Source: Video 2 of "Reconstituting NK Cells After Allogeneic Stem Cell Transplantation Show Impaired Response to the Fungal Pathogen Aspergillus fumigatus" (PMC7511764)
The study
The authors compare primary human NK cells from healthy donors and from transplant patients. They examine how the cells respond to the fungus Aspergillus fumigatus, including the surface receptor CD56, the actin cytoskeleton and chemokine secretion.

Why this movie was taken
It belongs to the single-molecule tracking experiments on CD56 in the plasma membrane, here with actin labelled as well. Living NK cells on glass were labelled sparsely with anti-CD56 antibody (SeTau-647 dye) and with the F-actin probe SiR700. The caption does not say whether this cell is from a healthy donor or a patient 120 days after transplant; no fungus is mentioned. Both labels were recorded by one camera with the same filters, so colour does not separate them; it appears to show intensity only. The strong actin signal was bleached beforehand to a level similar to CD56; the caption calls the CD56 signals bright. Single panel, HILO illumination, room temperature. Methods give 50 ms exposures; playback speed and scale are not stated.

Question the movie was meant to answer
How do single CD56 molecules behave relative to the underlying actin cytoskeleton?

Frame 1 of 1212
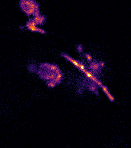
A natural killer cell resting on glass carries CD56, an NCAM-family adhesion receptor that spans its plasma membrane, above a cortex of F-actin that is continually built and dismantled. In other cells, membrane proteins diffuse laterally until cortical filaments fence them in or a link to actin holds them. The experiment asks which of these applies to CD56: sparse antibody labelling lets single receptors be followed while SiR700 marks the filaments beneath or beside them.

At the start, F-actin is distributed very unevenly. The strongest structure is a long, nearly straight process, probably a bundle of parallel filaments inside a thin protrusion or retraction fibre, flanked by faint, patchy signal that may be thin cortex close to the glass. Nearby, a rounded area with a mottled interior and a brighter edge looks like a contact zone with denser peripheral actin, and another actin-rich region ends in a short projection. Whether these parts belong to one cell is not clear.

Several compact, very bright spots sit along the long process. They are good candidates for CD56, but both labels share one channel, so dense actin could look the same. Only their motion, blinking or stepwise bleaching can begin to separate the two, and a single frame shows none of these.

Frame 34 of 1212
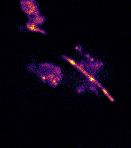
CD56 now looks mobile over an actin scaffold that barely changes. The long process, the rounded zone and the other actin-rich region keep their outlines, while compact spots change place. In the rounded zone, spots on the upper and right edge give way to others along the lower margin, so the bright edge I read as dense peripheral actin was at least partly these spots. If frames follow the 50 ms exposures without gaps, this takes under two seconds, probably too fast for cortical remodelling and better explained by receptors diffusing in the membrane. Bleaching or spots leaving the lit layer could also contribute, and individual identities cannot be followed with certainty.

On the process, one spot persists near the upper end with only a small shift, and another wanders around mid-process. A third, which seems to lie between them, stands clear beside the shaft at frames 10–25 as the shaft swings aside, then flickers and dims. It probably belongs to a neighbouring piece of membrane, which would explain why it lingers. The lower end repeatedly blurs and sharpens, so it probably swings free of the glass, which argues against a fully anchored retraction fibre.

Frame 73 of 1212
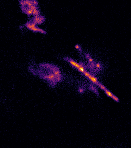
CD56 candidates on the long process stay within its narrow membrane but shift along it, while the process itself moves. The mid-process spot slides toward the lower end until about frame 58 and then partly returns. The lower spot creeps toward the tip by a little more than the tip itself extends, so some of its motion, but not the back-and-forth at mid-process, may be carried by the protrusion. On the upper half, the spot nearest the tip gives way to one further down, which brightens around frame 53 and stays near there. A receptor moving along the process could do this, but so could one dye going dark while another appears. The tip dims and returns, again suggesting it moves in and out of the lit layer.

In the small flanking patches, spots brighten and fade without clearly crossing the gaps, as expected for receptors kept on separate membrane islands, though blinking fits too. The rounded zone loses its lower-margin spots and shows an interior streak, while its lower-left edge draws in. Lingering alone cannot distinguish actin tethering from confinement by membrane shape.

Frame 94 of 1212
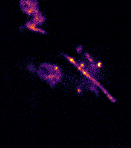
CD56 candidates now slide along the long process rather than stay fixed to its actin. The spot at mid-process works its way toward the upper end, while one nearer the lower end reaches the tip around frame 87 and is gone by frame 91. Opposite movements cannot come from the protrusion simply shifting lengthwise. They fit diffusion along a narrow membrane, although one dye replacing another remains possible.

After about frame 83 the process pivots and bows, while the distant actin-rich region stays put, so this is local movement, not drift. A bright spot seemingly on its upper half stays nearly in place and is left beside it, so it was probably in overlapping or neighbouring membrane and not firmly held by that bundle.

In the flanking patches, one spot vanishes and reappears near the same place, and another brightens strongly by frame 91. Blinking, new arrivals or movement into the lit layer could each explain this.

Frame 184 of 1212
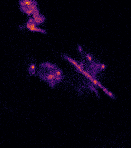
CD56 candidates keep turning over on the long process while its F-actin core persists. By frame 184 the bright spots seen at frame 94 are gone, leaving a dimmer but continuous line. This strengthens the view that the brightest spots are mostly CD56 rather than dense actin. Turnover is not steady loss: mid-process brightens around frame 124, a spot sits near the upper end by 154, and others light up mid-process and at the lower tip at 169. Diffusion along the membrane, blinking and bleaching probably all contribute.

On the flanking patches, signal lingers in the upper one throughout, while the outer corner goes dark near frame 154 and is occupied again by 169. Such recurrence suits receptors confined to small membrane areas, but does not show binding to actin.

Beside the rounded zone, a spot on its lower-left margin at 139–154 is followed by one on the neighbouring small patch. Crossing through connected membrane is possible, but identity is uncertain. The process's bow has relaxed, so that bending was reversible.

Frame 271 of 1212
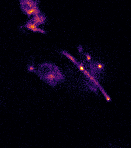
A CD56 candidate slides along the long process and vanishes, while another comes onto the same line from the side. The mid-process spot holds until about frame 250, is higher by 256 and gone by 259, a shift beyond what the process's slight tilt can explain. The bright spot seen on the shaft at 271 has a different origin: it appears beside the upper half at 259, clear of the shaft, and shifts until it lies on the shaft at 268–271. It may be crossing from touching membrane, or the shaft may be swinging over a patch that holds it. Meanwhile the lower end usually holds a spot from 199 on, dark at 259 when the lower shaft also dims. One receptor may linger there, or new ones may keep replacing it.

The upper flanking patch keeps its spot throughout, suggesting tight confinement. The outer corner empties at 199–213, refills by 227 and shows two neighbouring spots at 242, so probably more than one receptor uses that membrane.

In the rounded zone, an interior focus outlasts the edge spots that come and go. It could be dense actin or slow CD56; the shared channel cannot tell.

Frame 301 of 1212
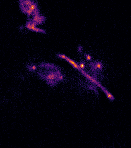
The long process swings over a neighbouring piece of membrane and leaves a bright CD56 candidate behind. The spot on its upper half stays almost in place from frame 271, is joined by a second signal just below it at 286–291, and stands clear beside the process by 301 as the process pivots and bows. The same thing happened around frame 94, so a small, probably glass-attached membrane patch seems to lie there. The spot had also come in from this side before 271, so it probably sat on that patch while the shaft lay over it. A receptor hopping between touching membranes remains possible.

The tip spot is absent at 276, back at 281, weak at 291 and slightly inside the end at 301. That argues against continuous immobilisation there and suits short-range diffusion, blinking or replacement. The upper flanking patch still keeps its spot, while the outer corner fades at 281 and recovers by 286. Streaks brighten the upper process at 301; moving CD56 or closer approach to the glass could explain them.

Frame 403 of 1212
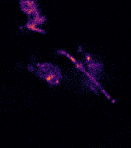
A CD56 candidate now crosses from the rounded zone onto the neighbouring small patch. A spot on the zone's near edge at frames 319–325 steps outward at 328 and 331, while another spot already sits on the patch. The two touch at 334 and form one spot about twice as bright at 337–343, which loosens and dims again by 352. Two receptors meeting and overlapping is the simplest reading, and it means the zone and the patch probably share continuous membrane. Similar spots sit between them at 386.

On the long process, almost no strong spots remain at 335–352, yet its line stays continuous, as expected for a bundled actin core. Its lower-end spot is strong at 318, absent at 335, back at 369 and at the extreme tip by 386. By 403 a faint gap separates it from the shaft, perhaps because membrane extends beyond the dense actin or part of the end has left the lit layer. The process bows again by 403, so its upper part is still flexible.

The upper flanking patch keeps its spot in every view, while the outer corner empties and refills. I earlier took that persistence as tight CD56 confinement, but a small actin focus would explain it equally well.

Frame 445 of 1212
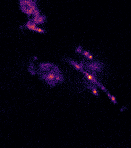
One CD56 candidate now gives the clearest sign yet of changing pace along the process. A very bright spot stands out just above mid-process at frame 417, slides toward the lower end by 424, then slows and has almost halted from 431 to 445. The actin-rich shaft straightens and its upper end fades or draws in, so some of the first step may be carried with it. Diffusion followed by transient trapping is the probable reading, but membrane geometry could slow a receptor as well as an actin link.

The upper flanking patch brightens at 431, stretches at 438 and resolves into two foci by 445, so its signal cannot all be one fixed actin focus. The lower flanking patch gains a spot at 438 that shifts outward slightly by 445.

On the rounded zone, a near-edge spot at 431 is followed by one on the small patch at 438, again compatible with crossing. The lower tip dims at 424–431 and recovers, suggesting renewed movement through the lit layer.

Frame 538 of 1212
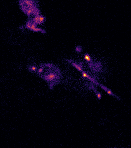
CD56 candidates near the process's lower end now move independently of the actin bundle and of each other. A spot holds just inside the tip at frames 445–491, lies further up at 507 and further still by 523, then eases back outward at 538, while the thin actin-rich shaft remains beyond it. This points to diffusion with temporary lingering at the tip, not a permanent anchor there, although one dye may have replaced another. The mid-process spot keeps shifting back and forth over a short stretch as the shaft swings, as expected for loose confinement or transient trapping.

On the lower flanking membrane, empty at 476–491, a spot lights up against the shaft at 496 and moves away from it step by step, standing well clear by 511. Passage from the process membrane into the flanking membrane would fit, though it may have started on membrane lying under the shaft. On the upper flanking membrane, up to three foci line up at 461 and 523, while a single compact signal shines very brightly at 538. Probably several mobile receptors share this strip and sometimes overlap.

Beside the rounded zone, spots occupy its near edge and the small patch together at 523–538, so at least two emitters share that connected membrane.

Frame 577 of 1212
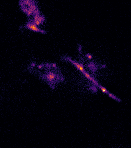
CD56 candidates now show fast movement, lingering and abrupt loss over the same persistent actin bundle. The mid-process spot slips steadily toward the upper end from frame 551 to 577, while the lower tip reaches slightly outward, so the shaft is not simply carrying it. The lower spot gives way to a streak along the shaft at 557, then a spot holds further up from 564 to 577. Rapid diffusion followed by transient trapping fits, though a second receptor could have lit up there.

On the lower flanking patch, a spot moves inward and brightens, pauses at 564–571 and is gone by 577, leaving faint membrane or cortex. Bleaching or blinking probably explains this sudden loss. The upper patch's very bright signal drops to one modest spot by 545, in line with overlapping receptors parting or one dye going dark.

In the rounded zone, a lower-margin spot comes and goes while the interior focus endures, strengthening the case for dense actin there.

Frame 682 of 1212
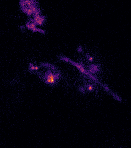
Two CD56 candidates part where the lower flanking membrane touches the long process. One bright spot sits on the shaft at frames 604–613; from 616 there are two, and they move apart. One drifts toward the tip and fades from 665. The other lies slightly off the shaft as soon as it is resolved, slips toward mid-process, stands beside the shaft at 665 and is well inside the flanking membrane by 682. Two overlapping receptors separating into different membranes would fit, but the second dye may simply have lit up on flanking membrane, so a crossing is not shown. Moving in opposite directions, the pair cannot have been carried by the shaft sliding lengthwise.

Another spot lingers near mid-process from 595 to 647, then dims. By 682 no strong spot remains on the process. Its lower shaft also blurs, probably lifting from the glass, so lost signal is not only dye bleaching or blinking.

The rounded zone shows a right-edge spot at 595–612 and lower-margin spots at 647–665. By 682 that margin has drawn in and the interior holds several bright foci. Receptors may have gathered there as the contact shrank, so I now doubt that all its interior signal is dense actin.

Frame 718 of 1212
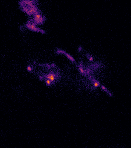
The lower flanking membrane draws in toward the long process, probably carrying a CD56 candidate with it. The spot stays put at frames 682–688, then moves toward the shaft by 700 as the patch's faint outer part disappears. It is dark at 706–712, and a spot lies at the shaft at 718. This could be the same receptor after blinking or leaving the lit layer, or a different one, so a full crossing is not shown.

Near mid-process, a spot stays almost in place from 694 to 712, dimming between, while the shaft tilts around it. By 718 the upper shaft has bowed, leaving a gap above mid-process, and the lower tip has drawn back. Bending, partial lift-off or lengthwise sliding could explain this.

In the rounded zone, foci merge at 688, separate and regroup repeatedly around a centre that stays lit in the same place. Mobile receptors crowding over a lasting core, of actin or of held CD56, fit this best. On the distant actin-rich region, a spot appears at 688 and lingers nearby through 718, suggesting slower or confined CD56 there.

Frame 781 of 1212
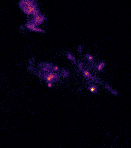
A CD56 candidate near the lower part of the process now leaves the actin bundle. It lies on the shaft at frames 718–729, beside it from 739, and stands clear within faint flanking membrane by 781. The shaft swings the other way, but the spot itself also shifts outward, so uncovering alone does not explain the gap. The receptor probably diffused through joined membrane or was carried by the patch spreading again, though its frame-718 position could have been on overlapping patch membrane.

In contrast, the mid-process spot stays within a short stretch while varying in brightness. Another appears near the upper end briefly at 751 and again from about 769 to 778. The bow straightens by 739; the upper end then fades at times, probably from partial lift-off.

The rounded zone gains a faint lobe toward the process at 749, with a spot on it at 760–771. This suggests membrane newly touching the glass and receptors entering it. The outer corner, diffuse until 760, holds one or two compact spots from 763, drawn out into a short streak by 781. Receptors moving within that small membrane area explain this best.

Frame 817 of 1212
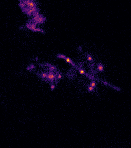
CD56 candidates near mid-process now slide both ways along the actin bundle. One spot drifts toward the lower end from frame 781 to 805, then reverses and by 817 lies above its starting point. A second spot near the upper end drifts the same way by a similar amount up to 805, so the shaft sliding lengthwise may have carried part of that outward leg. Between 811 and 817 the upper spot and lower tip shift back toward the upper end much less than the mid-process spot, so carriage explains only part of the return. The rest fits diffusion along the membrane. Meanwhile the upper shaft lengthens and curves, probably as hidden bundle returns to the lit layer.

At the lower flanking membrane, two spots coexist at 787, 799 and 817, with a smear between at 811 that may be fast-moving receptors or blur. At least two emitters therefore use this junction, one on the flanking membrane and one nearer the shaft.

The outer corner loses its compact signal at 787 and regains it by 793, arguing against permanent membrane folding. In the rounded zone, the crowded interior foci spread apart from 793, while a near-edge spot appears by 799. This again favours mobile receptors, though some central actin may remain.

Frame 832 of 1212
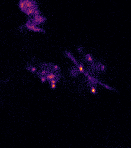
Contrasting CD56 behaviours appear side by side: receptors slide along membrane margins and the process, while another stays where the shaft pivots. On the rounded zone, a right-edge spot creeps stepwise along the margin from frame 817 to 832, stopping just above the lower-margin spot. That steady path suits a receptor diffusing in edge membrane, perhaps guided by peripheral actin, better than random blinking. The central signal barely moves, so some dense actin there again looks likely.

On the process, the upper spot approaches the upper end by 822, dims and is lost by 825. The visible shaft shortens and straightens over the same period, so bleaching, blinking or partial lift-off could each end it. The mid-process spot varies in brightness but shifts only slightly as the shaft tilts around it, as expected for transient trapping or a local membrane attachment.

At the lower flanking membrane, the inner spot fades by 825 while the outer one brightens. Two receptors may have overlapped, or one dye went dark while the other became better lit.

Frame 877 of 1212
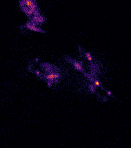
The CD56 candidate that seemed trapped near mid-process now travels steadily toward the process's lower end. It advances along the shaft from frame 832 to 877, more slowly after 855, while a second spot near the tip holds almost still from 855. The shaft therefore cannot simply be carrying it lengthwise. This makes the hold I described at frame 832 temporary rather than a fixed attachment. The run covers roughly a quarter of the process in about 45 frames. At 50 ms per frame, and if the camera scale matches the companion CD56 movie, that is near 1 µm/s, far faster than the 1–5 µm/min reported for actin retrograde flow in other cells' protrusions (PMC2518865). Diffusion in one-dimensional membrane can produce such a run by chance, so riding on flowing actin is unlikely.

Where the spot started, a broad, fuzzy signal builds up by 869 and loosens by 877 as the nearby shaft becomes faint and broken. Membrane or actin bunching at the pivot, or several fast receptors, could explain it, with partial lift-off of the bundle.

In the rounded zone, the central signal stays but reshapes, stretching toward the right edge by 877 as that edge's spot fades. Mobile receptors probably overlie some of the dense actin there.

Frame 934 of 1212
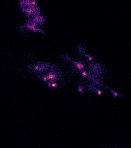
The CD56 candidate that ran toward the process's lower end now goes back, retracing its path past mid-process by frame 934. It advances unevenly, with a small setback at 896 and a larger step at 905–915, while the tip spot lies further outward than at 877. Carriage by the shaft therefore cannot explain the return, and such reversals suit one-dimensional diffusion better than transport by moving actin.

At the pivot, the fuzzy signal endures while a compact spot brightens on its margin at 905–915 and then blends in, probably mobile CD56 over locally bunched actin or membrane. On the lower flanking membrane, a spot near the shaft at 887–905 gives way to one further outward by 915, so either a rapid slide or a second receptor.

In the rounded zone, the stretched centre resolves by 887 into a stable core and a separate edge spot, supporting receptors over dense actin. Two lower-margin spots at 915 give one much brighter spot at 925, then a bright and a dim one: probably receptors briefly overlapping, not proven binding.

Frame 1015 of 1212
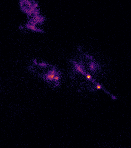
The travelling CD56 candidate meets another at the pivot, overlaps it and leaves again. It slides up from mid-process after about frame 949, lies just below a spot at the pivot at 967 and merges with it by 970. Through 988–1000 two foci touch and separate several times. From 1003 one runs down to mid-process, while its partner stays at the pivot and shows only at times. At 1015 the two bright spots on the shaft are therefore not this pair: the lower one sits where the lower flanking membrane touches the process, where a spot had lingered until 991 and returned by 1009. Two receptors overlapping briefly without lasting binding is the simplest reading, though one dye replacing the other at the pivot remains possible.

The fuzzy pivot signal disperses by 961 and returns only as a faint streak, so stable bunched actin there looks less likely than mobile receptors or temporarily folded membrane.

The upper flanking patch dims from 975 and loses its compact spot by 1001, probably by bleaching or receptor exit, which further weakens a fixed actin focus. In the rounded zone, lower-margin foci crowd inward, flare at 975–988 and fade by 1015, suggesting receptors gathering briefly over a dimmer, perhaps actin-rich, centre.

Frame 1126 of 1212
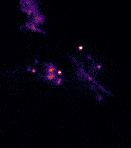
A CD56 candidate on the process makes another full excursion, and others circulate around a more stable centre in the rounded zone. The mid-process spot runs toward the lower end from frame 1015 to about 1050, then slides back toward the upper end by 1089, pauses and dims. The lower spot stays nearly in place as the shaft swings away by 1052, so it probably sat on flanking membrane. The upper shaft dissolves into haze at 1071 and is a line again by 1107, so lift-off is likelier than actin disassembly.

The rounded zone's centre stretches into a bright diagonal band at 1071. By 1089 it has a two-lobed core with separate spots on its right edge and lower margin; these shift along the margin to 1126 while the core persists, probably receptors in edge membrane around a denser actin core. On the neighbouring small patch, a spot steps away from the zone between 1071 and 1126, consistent with diffusion, though a second emitter there leaves identity uncertain.

Beyond the upper end, a faint patch holds a bright spot at 1089 and 1126 but not 1107, fitting blinking or replacement.

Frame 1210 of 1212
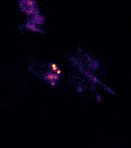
CD56 candidates gather along the upper-right edge of the rounded zone, one climbing its margin and another coming in along the bridge from the small patch. A bright right-edge spot at frame 1168 moves up the margin at 1174–1183 and reaches the upper edge, a steady path that suits diffusion in edge membrane. Meanwhile a spot between the patch and the zone, first seen at 1153–1162, is visible again from 1180, faintly together with the fading patch spot. It is therefore probably a different receptor from the patch spot. It holds at 1183–1189 and shifts inward from 1192; by 1201 two spots lie side by side on the zone's edge, overlap at 1207 and touch at 1210. The zone's lower core persists, but its upper lobe dims at 1168 and is gone by 1182. That lobe was therefore probably receptors, and my frame 1126 reading of the whole centre as stable actin was too broad.

On the process, the mid-shaft spot shifts back and forth over roughly a fifth of its length. Both ends fade by 1196 and the lower tip returns at 1210, again favouring lift-off over actin disassembly.

Overall, the movie supports mobile CD56 with temporary, local confinement over longer-lasting actin; it does not demonstrate direct actin binding.

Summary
CD56 receptors in this NK cell membrane appear to diffuse over F-actin structures that outlast them. If frames follow at 50 ms, as the clock of the companion CD56 movie does, the movie covers about one minute. The actin-rich process pivots, bows and straightens (frames 83–94, 301, 700–739) and often blurs, probably because it lifts from the glass. Its line fades to about a quarter, while the distant actin-rich region keeps more than half its signal, so bleaching alone does not explain the loss. CD56 candidates on it linger, slide and vanish. At 832–877 one leaves mid-process for the lower end, and by 934 it has come back. Flanking membrane patches empty and refill, and some spots cross: at 319–337 one steps from the rounded zone onto the small patch and merges with another. In the rounded zone, receptors move along the margin (817–832, 1174–1183), and by 1210 bright spots crowd its upper-right edge. Its lower core stays in place and does not fade as the distant actin does, so it may be actin topped up by held or visiting CD56. I first took the bright edge, and later the whole centre, for dense actin; much of each was probably CD56.

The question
The movie answers partly. CD56 candidates move independently of the actin bundle: two slide in opposite directions at 73–88, two part at 616–634, and one runs down and back at 832–934, each beyond what carriage by the shaft explains. A mid-process spot can be followed with short gaps from 415 almost to the end, though dye replacement in the gaps is possible. Its squared displacement grows in proportion to time for about 1.5 s and then levels off: confined diffusion, near 0.2 µm²/s if the camera scale matches the companion movie, not steady transport. Its fastest run, near 1 µm/s, far exceeds retrograde flow in other cells (1–5 µm/min, PMC2518865). The cause of the confinement remains open: actin links, actin fences, narrow membrane or glass contact would look alike. No frame shows direct binding to actin. In earlier work, cytochalasin D reduced CD56 relocation in NK cells meeting A. fumigatus (PMC5522490); without such treatment or a fungus, this movie cannot test dependence.

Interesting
1. The followed spot stays between two places where neighbouring membrane touches the process: the pivot, where a CD56 candidate recurs (10–25, 82–94, 259–307, 904–949), and the lower flanking membrane. Throughout the movie few spots lie on the shaft just beyond that lower contact. Contacts could act as partial barriers or brief traps, or the shaft may be dimmer there. I am fairly sure of the range, unsure of the cause. Two-channel tracking with interference reflection imaging, which maps glass contacts, would test this.

2. CD56 candidates gather at the rounded zone's edge, touching by 1210 while the diffuse signal around them retreats. A shrinking contact could concentrate receptors, or CD56 might cluster. Crowding is fairly clear, clustering speculative: earlier overlaps (334–352, 970–1003) came apart. Monovalent labels would exclude antibody cross-linking; a membrane dye would separate density from area.

3. The process swings repeatedly while keeping its line. It could be a filopodium-like sensor or a partly detached retraction fibre; passive thermal bending may suffice. I am confident of the movement, not of its origin. Imaging in three dimensions at 37 °C, with and without myosin or Arp2/3 inhibition, would help, as would a fungal target.

